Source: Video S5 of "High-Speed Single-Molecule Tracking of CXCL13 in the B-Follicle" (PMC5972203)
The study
The authors built a high-speed fluorescence microscope to track single dye-labelled molecules and measure diffusion of the chemokines CXCL13 and CCL19 in buffer, collagen and mouse lymph node sections.

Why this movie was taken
It is an example of raw tracking data in a simplified tissue mimic. There are no cells. Human CXCL13 carrying one far-red dye (Alexa Fluor 647) is in a gel of rat-tail type I collagen. Red is dye fluorescence over camera noise; the collagen is not labelled. Single panel, one narrow camera strip, widefield narrowfield illumination. White lines drawn by the software are tracks of detected molecules. Exposure about 0.59 ms, one frame every 0.65 ms or so; the printed clock runs from 0 to 49 ms, played 100× slowed. A molecule may bleach or leave focus. Scale bar 1 µm.

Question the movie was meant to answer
Can single chemokine molecules be followed in collagen at this speed, and how does each one behave from frame to frame?

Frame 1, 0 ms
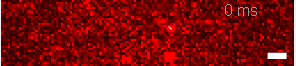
The system is a purified chemokine diffusing through a fibre network, with no cells to secrete, bind or remove it. CXCL13 is a small protein of roughly 10 kDa. In lymph nodes, follicular stromal cells make it, and it guides CXCR5-bearing B cells into follicles. How far it spreads depends on diffusion, binding to matrix and uptake. Here only collagen remains, so any slowing should come from water-filled pores, fibre obstruction or weak sticking to fibres. The molecule's identity is taken from the matching caption, since the frame does not name it.

A freely diffusing protein this size would be expected to move about half a micrometre per 0.65 ms frame, so the experiment asks whether successive positions can still be linked.

At 0 ms, at least two probable dye-labelled molecules stand out from the camera noise as compact spots about 1.5 µm apart. The upper one already carries a track of about 0.2 µm, which is too short to separate diffusion from localisation error. The lower one is larger and brighter but untracked; it may be better focused, or could be an aggregate or two neighbours. The unlabelled fibres are invisible, so nothing yet shows whether either molecule is free or bound.

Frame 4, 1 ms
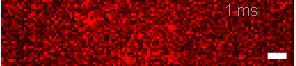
The tracked CXCL13 molecule is staying put rather than diffusing freely. Its track folds back on itself within about 0.2 µm over three frames, where a free molecule should step about half a micrometre each frame. This favours a molecule held in place, probably stuck to an unseen collagen fibre, although an aggregate is possible. Pore obstruction alone seems unlikely, since collagen pores are usually much wider than a 10 kDa protein. The jitter may be mostly localisation error.

At 1 ms the track ends, but the spot shines as strongly as before at the same site, so the software missed one detection of a molecule that had neither left nor bleached.

The lower spot also stays at its place, as does a third spot about 2.3 µm to its side, which the first note missed. The lower spot is somewhat weaker than in the first frame, but the difference is close to the frame-to-frame photon noise and does not show loss of an emitter. A new patch about 4 µm from the tracked molecule, seen in the last frame, could be an arriving molecule or noise.

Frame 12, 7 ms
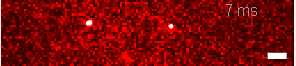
CXCL13 in this gel is mostly held in place, and one held emitter is now lost in a single frame. The lower spot keeps a steady brightness to 5 ms, then falls to background between one frame and the next and is still dark at 7 ms. One abrupt loss is what a single dye bleaching, or one molecule leaving its site and the focus, would look like; a cluster of many dyes would more probably have faded in stages. Its neighbour, 2.3 µm away, persists.

The first molecule is tracked again from 3 ms, with gaps, and barely shifts, so the earlier loss was a dropout rather than a departure. The patch I called possible noise at 1 ms is a second held molecule, tracked from 2 to 7 ms within about 0.2 µm. A free molecule would spread over more than a micrometre in that time, which strengthens the case for sticking to unseen collagen.

A third track starts at 4 ms, reaches about 0.6 µm by 5 ms, then ends. It begins on a weak spot that has been there since 0 ms, so it may show release of a held molecule, or a dim held one linked to nearby noise. Another brief track at 6 ms is too short to classify.

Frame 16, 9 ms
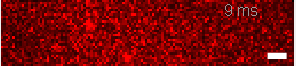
The held CXCL13 molecules keep their places while the tracker loses them, so the end of a track is not the end of binding. The second tracked molecule, about 4 µm from the first, loses its track by 8 ms, yet its spot shines at full strength at the same site at 9 ms. The untracked emitter beside the lost lower spot also stays within about 0.2 µm. Holding thus lasts at least several milliseconds, probably on unseen collagen, though aggregates remain possible.

The first molecule behaves differently: it is tracked into the first 9 ms frame, then loses its track and its signal falls to about half. A brief dark state within the exposure or plain photon noise would do this, and one weak frame does not show bleaching or release.

Mobile molecules remain weakly supported. A new track of nearly half a micrometre lasts one frame at 7 ms, and a separate untracked patch is clear for one frame at 8 ms. Either could be a passing molecule.

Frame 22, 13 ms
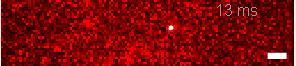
The held CXCL13 molecules are still in place, and the first molecule, which weakened at 9 ms, has recovered. Its spot is back at full strength at 10 ms, one frame later, and from 11 to 13 ms its track stays within about 0.2 µm. Permanent bleaching or release is therefore ruled out for that dip; a brief dark state of the dye or photon noise fits best, because a second molecule binding the same site within a millisecond is less likely.

The second tracked molecule, about 4 µm away, never went dark. It is tracked again from 11 ms and barely shifts, and its track drops out in the last frame while the spot remains. Free diffusion would probably have carried either molecule more than 2 µm since it was first seen, so sticking to unseen collagen, or an immobile aggregate, still explains them best. The untracked emitter also persists.

A mobile fraction gains a little: a patch seen at 10 ms about 1.2 µm from the second molecule lies at the start of a 0.4 µm track that lasts one frame at 11 ms. A molecule passing through focus would do this, but one step cannot prove it.

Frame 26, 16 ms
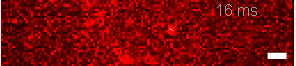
The three persistent CXCL13 emitters are still held at 16 ms, which now argues against heavily hindered diffusion as well as free diffusion. Even a molecule slowed tenfold would typically wander about 0.8 µm in this time, yet each spot returns within about 0.2 µm of its old site. Sticking to unseen collagen, or immobile aggregates, remains the best explanation.

The first molecule loses its track at 14 ms, but its brightness stays level until the software finds it again at 16 ms. The second, 4 µm away, is weaker early at 14 ms, recovers in the next frame, is tracked briefly at 15 ms and is untracked again. One stay is thus cut into several short tracks, so track length would underestimate binding time.

The signal around the untracked emitter broadens at 15 ms, probably because a second patch lies about half a micrometre from it. A few faint patches last only one or two frames, as molecules crossing the focus would, but none can be followed.

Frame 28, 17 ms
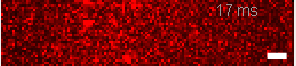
The first CXCL13 molecule is lost after 16 ms at one fixed site. Its spot is compact, tracked and at full strength in the first 16 ms frame; in the next its old site has fallen to background, while its track lengthens by about 0.4 to 0.5 µm, and at 17 ms both are gone.

A step of that size followed by loss is what release from a fibre and escape from focus would look like. Bleaching of a single dye would also end the signal in one frame, and the last step would then be a false link to noise, since no clear spot shows around the end of the track. A return to the old site would favour a dark state over either.

Two emitters are still securely held. The second tracked molecule, 4 µm away, is untracked but keeps its site, and forms a compact spot at 17 ms. The untracked emitter near the strip edge keeps its place in every frame. A broad patch about 1 µm from the second molecule lasts one frame and is wider than the held spots, as a molecule blurred by motion or defocus would be.

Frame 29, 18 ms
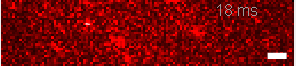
The second tracked CXCL13 molecule is still held in place. A new track of about 0.2 µm appears over the compact spot seen at 17 ms, so the gap since 15 ms was the tracker's and not a release. An immobile aggregate, or another molecule binding the same site, would look similar.

The first molecule, about 4 µm away, does not come back: its site stays at background, so bleaching, release and a longer dark state remain unresolved. The untracked emitter near the strip edge keeps its place, with only a noise-sized drop in signal.

Two new untracked patches stand out at 18 ms. One, roughly 1 µm from the untracked emitter, is broader than the held spots, as a CXCL13 molecule blurred by diffusion or defocus would be. The other lies nearly 6 µm from the second molecule, but only about 1.4 µm from the site the first molecule left two frames ago. A released molecule could cover that distance, but nothing shows it on the way, so a different molecule entering focus is just as possible.

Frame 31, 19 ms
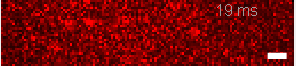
The patch seen at 18 ms nearly 6 µm from the second tracked molecule turns out to be a newly held CXCL13 emitter. It appeared in one frame, and over three frames it stays nearly as bright as the established ones and moves only about 0.1 µm. A molecule that diffused in and stuck to unseen collagen would do this, though recovery of a dark dye already there is also possible.

The second molecule's track folds back within about 0.2 µm, then ends by 19 ms, while a clear spot remains within about 0.2 µm of the same site, so this is another tracking dropout rather than release.

The long-lived untracked emitter is clear in the first of these frames, then drops to less than half its usual signal at 19 ms. A dark state, bleaching or release would all look alike after one frame.

The broad patch near it vanishes within one frame, as a mobile molecule could. Fainter patches appear elsewhere, including one about 1 µm from the second molecule, but linking them into a path would be a guess. The first molecule's site stays dark.

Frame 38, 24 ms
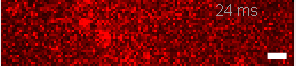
The second tracked CXCL13 molecule stays held to 23 ms at nearly constant brightness, probably on unseen collagen, though an immobile aggregate remains possible. The tracker links it only once, over about 0.2 µm at 23 ms, although it never goes dark. At 24 ms its spot lies about 0.25 µm to one side, in one frame, while the old site has dimmed. Localisation error, a short slide or a hop to a neighbouring attachment could each do this, and one frame cannot tell them apart.

The long-lived untracked emitter, about 2.8 µm away, is back by 20 ms at the same site, so its loss at 19 ms was a brief dark phase and not release. The emitter nearly 6 µm from the second molecule stays bright into 20 ms and then falls to background, so its hold lasted only about 3 ms or its dye bleached.

A bright patch, about twice as broad as the held spots, appears at 24 ms about 1.3 µm from the second molecule. Its sudden arrival and width fit CXCL13 diffusing through the focus during the exposure.

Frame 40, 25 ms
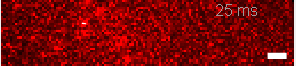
A CXCL13 molecule probably crosses the gel's pores here, the best hint yet of a mobile fraction beside the held one. The broad patch about 1.3 µm from the second tracked molecule is linked in the next frame by a track of roughly 0.4 µm and then leaves no signal behind. Steps of this size fit free diffusion, where individual steps scatter around half a micrometre, and motion during the exposure would broaden the spot.

A similar broad patch lies about 0.8 µm from where the first appeared at 25 ms, and would extend the path. But patches flashed at that same place, within about 0.1 µm, at 14 and 18 ms, so it may be a blinking or reused site rather than the same molecule. The software draws no link.

The second molecule is still held, but at a new position. Its signal stays about 0.25 µm from the old site for two more frames, the old site is dark, and a 0.2 µm track marks the new one at 25 ms. The untracked emitter has not shifted, so this is no drift of the gel. A small hop along a fibre or a rebinding neighbour fits better than localisation error.

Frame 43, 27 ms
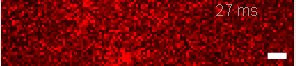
The second tracked CXCL13 molecule remains held at the position it took up at 24 ms. A short track marks it late in 25 ms, a compact spot is there at 26 ms, and by 27 ms it is untracked and more diffuse without having moved back. The displacement of about 0.25 µm therefore lasts, which favours a real hop or a second molecule in the next attachment point over localisation error. A separate weak patch about half a micrometre away at 25 ms is probably another emitter, and is gone at 26 ms.

The long-lived untracked emitter, nearly 3 µm away, is present at its old position from 25 ms, weaker and blurred at 26 ms and strong at 27 ms. Its signal fluctuates around one site, as a held molecule with an unsteady dye or focus would.

The candidate mobile molecule vanishes within one frame, with no third position to confirm its path. A diffusing molecule leaving focus would do this, so the mobile fraction remains tentative. A patch about 1 µm from the second molecule, at the strip edge, recurs and is probably another held emitter.

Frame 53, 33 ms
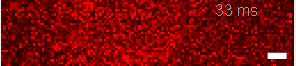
The second tracked CXCL13 molecule is lost in a single frame at 31 ms, after a hold of about 30 ms. Short tracks of about 0.2 µm mark its new site at 28, 30 and early 31 ms, and its spot is at normal strength right up to the last of these. The site then drops to background and stays dark to 33 ms. The abrupt fall fits bleaching of one dye, or release of one molecule, better than slow defocus or the fading of an aggregate, but the movie cannot separate those two.

The long-lived untracked emitter stays at the same site from 27 to 32 ms, brightest and broadest around 30 ms. A free molecule would typically have moved more than a micrometre in those 5 ms, so sticking to unseen collagen or an immobile aggregate still fits best, and the brightening could be a focus change or a second dye. It remains untracked even when bright, probably because it lies near the edge of the camera strip, so the tracks would miss one of the longest holds. By 33 ms it has dimmed to a weak patch.

No convincing mobile molecule appears, so the free fraction stays tentative.

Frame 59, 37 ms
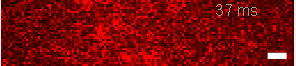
The long-lived CXCL13 emitter is still held. The spot that dimmed at 33 ms strengthens at 35 ms at the same site near the strip edge, then persists with fluctuating brightness to 37 ms, still untracked. Dimming was therefore not release, and sticking to unseen collagen or an immobile aggregate still fits best. A weaker patch recurs about 1.1 µm beside it, perhaps another held emitter.

A second molecule may be mobile. About 1.6 µm away, a broad patch at 35 ms is linked in the next frame by a track of roughly 0.4 µm, then has no clear spot at 36 ms, as free diffusion out of focus would produce. But a broad patch late in 37 ms lies only about 0.4 µm from the first. A loosely held molecule with a blinking dye, or a new arrival, could explain that, so the mobile fraction stays tentative.

A brief, short track at 36 ms falls on a weak spot that has shone at that place since the early frames, almost always untracked. It is best read as one more held emitter that the software finds only once. The sites of both molecules tracked earlier stay dark.

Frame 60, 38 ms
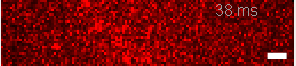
The candidate mobile CXCL13 molecule probably remains in focus for another frame, but its position does not settle whether it is free or loosely held. The broad patch late in 37 ms gives way at 38 ms to a similar, still broad patch about 0.3 to 0.5 µm away. A free molecule could take such a step in one frame and would blur during the exposure. However, the centre of so ragged a spot is uncertain, and repeated appearances within a small area also fit weak, intermittent sticking to unseen collagen. The software draws no track here, so the link between the two patches is my inference.

The long-lived emitter near the strip edge still gives signal at its old site, and so does its neighbour roughly 1 µm away, both weaker than before. This dimming lies within their earlier fluctuations and is not evidence of release. A diffuse patch about 1 µm from the long-lived emitter could be an arriving molecule or clustered noise.

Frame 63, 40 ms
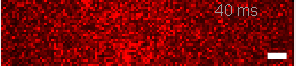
The long-lived CXCL13 emitter stays held to 40 ms, present at its old site in every frame and stronger than at 38 ms in the first two, so that weakness was a fluctuation and not the start of release. Its neighbour roughly 1 µm away is weak for two frames, then is clearer in place at 40 ms, as a blinking or slightly defocused held molecule would be. A spot at the opposite edge of the strip, about 3.7 µm away, also shines in each frame. It is the edge patch noted earlier about 1 µm from the second tracked molecule's site, and is probably held too, on unseen collagen or as an aggregate. It has outlasted that molecule, whose site remains dark.

The candidate mobile molecule has no secure spot in the next frame, nor does the diffuse patch near the long-lived emitter. Diffusion out of focus or a dark dye state could explain either loss. A new patch at 40 ms, about 1 µm from the candidate's last position, is within a free molecule's reach after 2 ms, but no intermediate position or track links them.

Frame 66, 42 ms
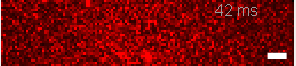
The long-lived CXCL13 emitter and its neighbour roughly 1 µm away are both still held, but their signals change in opposite directions. The long-lived one is strong late in 40 ms, then weakens to a ragged patch about 0.3 to 0.4 µm to one side by 42 ms. The neighbour brightens in place and becomes the clearest spot. A shared focus drift or lamp change would probably affect both alike, so separate blinking, movement of individual attachment points or photon noise fits better. The small shift could be localisation error in a dim spot or loose attachment, and one frame does not show release.

The patch that was new at 40 ms disappears within one frame, while another appears about 0.8 µm away at the strip edge and is gone by 41 ms. A free molecule could make that step and escape, but no track links the two. The spot at the opposite edge weakens, then recovers near its old site by 42 ms, which again suggests a held emitter with unsteady signal.

A faint new signal also builds up, from frame to frame, about 2.5 µm from the neighbour and close to the site where an emitter was held at 18 to 20 ms.

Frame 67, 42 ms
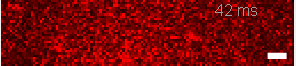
The long-lived CXCL13 emitter is still held. Its signal strengthens into a compact spot at the old site near the strip edge, reversing both the dimming and the shift of the previous frame. The shift was therefore probably localisation error in a weak spot, or movement on a loose attachment, rather than the start of release. Its neighbour, then the clearest spot, now has no secure signal. Separate blinking or photon noise fits this exchange better than shared focus drift, and one frame cannot show that the neighbour detached.

The faint signal about 2.5 µm from the neighbour becomes a clear, slightly elongated patch. It was already building up while the neighbour was bright, so the neighbour did not jump there. A different molecule settling at a site, or a dye recovering on one already held, would look like this. It lies only about 0.3 µm from the place where an emitter was held at 18 to 20 ms, so this small region may offer more than one attachment point. The spot at the opposite edge becomes diffuse, and no tracks are drawn, so the mobile fraction remains tentative.

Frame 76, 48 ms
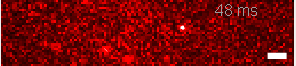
One CXCL13 molecule appears to have paused, hopped and paused again, the best hint so far that a single molecule switches between held and mobile. The patch seen at 42 ms, which had been building up since 40 ms, stays within about 0.2 µm until 45 ms and is briefly tracked, so it was a held emitter. In the first 46 ms frame it drops to background in one step. Weak signal is already rising about 0.8 µm away, and by the next frame a compact spot of similar brightness stands there. That spot barely moves to 48 ms, where its track folds tightly on itself.

A free molecule could cover that distance in one or two frames, so brief release from one unseen fibre site and rebinding at another would fit, and the close timing and matched brightness support it. But no track joins the sites, and one molecule bleaching or leaving as another arrives remains possible.

The long-lived emitter stays held throughout, while its neighbour fades and returns only weakly. About 1.2 µm from the long-lived emitter, a spot present for two sightings at 48 ms gains a 0.2 µm track, too short to classify.

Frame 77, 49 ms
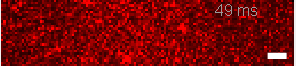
The molecule thought to have hopped is still held at its new site at 49 ms: its spot remains within about 0.1 µm and at full strength, although its track has gone. This supports a second pause, probably on unseen collagen, but does not prove that one CXCL13 molecule made both stops. The long-lived emitter also keeps its place near the strip edge.

The briefly tracked spot about 1.2 µm from that emitter has no secure signal now. Release and escape from focus would do this, but so would a dark state or bleaching, and no later frame can decide.

Overall, the movie shows that single emitters can be followed at this speed, but in short, broken tracks. Most of those followed stay lit at fixed sites while the tracks come and go, and several end in one frame, as single dyes or single molecules would. Mobile molecules remain inferred from broad patches that last a frame and a few unlinked or one-step moves. Because fast molecules blur and escape, the tracks probably over-represent held ones, so they cannot give the bound fraction.

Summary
CXCL13, freed from cells and receptors, can diffuse through the gel's pores or probably stick to unseen collagen fibres. The emitters I could follow were held. Three that were almost never tracked stay within about 0.1 µm of one site from 0 to 49 ms, the clearest near the strip edge. Free diffusion would have carried a molecule several micrometres in that time.

The two molecules tracked most often lie more than 4 µm apart. The first was held from 0 ms and lost at 16 ms. The second appeared at 1 ms, shifted by about 0.25 µm at 24 ms and stayed there until it was lost at 31 ms. A third emitter was lost between 5 and 6 ms. Each loss took one frame, and neither tracked site lit up again.

Mobile molecules are less certain. Broad patches that last one frame occur more often than camera noise would produce, and three one-step tracks near 0.4 µm begin on a patch away from the held sites. No molecule could be followed over several free steps.

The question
The movie answers it partly. Single emitters, probably single CXCL13 molecules, can be detected and linked at this speed, but only in short, broken tracks. Held emitters jitter within about 0.2 µm and keep shining while the tracker drops them, so track length underestimates holding time.

Loss in one frame, at 5 to 6, 16, 31 and 46 ms, supports single molecules, because a cluster of dyes would fade in stages. It does not separate bleaching from release, and the display saturates, so brightness cannot count dyes. Free movement is seen only as single steps and blurred patches. The movie shows no fibres and no long mobile track, so it cannot identify what holds the molecules or give a bound fraction.

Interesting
1. CXCL13 emitters stay at fixed sites without cells. The companion movie of CCL19 in collagen shows the same bright fixed sites and abrupt losses, so holding is not peculiar to CXCL13. In tissue, CXCL13 binds heparan sulfate (PMC5666081), and removing it speeds CXCL13 diffusion in tonsil follicles about eightfold (PMC7376062); here no heparan sulfate was added, so collagen, aggregates or adsorption to glass are the candidates. I am sure of the holding, but not its cause. Label the collagen, image away from glass, compare free dye and another protein, and raise salt.

2. Held emitters end in one step after about 3 to 30 ms, while others last the whole movie. Bleaching would follow the light, and release would not. Vary laser power to separate them. I am confident of the steps, not of their cause.

3. Small displacements between holding sites may be hops: about 0.25 µm at 24 ms, and about 0.8 µm at 46 ms, where one emitter goes dark as another of similar brightness lights up. Either could be one molecule rebinding along a fibre, or two molecules. My confidence is moderate for the first and low for the second. Sparser, brighter molecules tracked in three dimensions beside labelled fibres could test this.

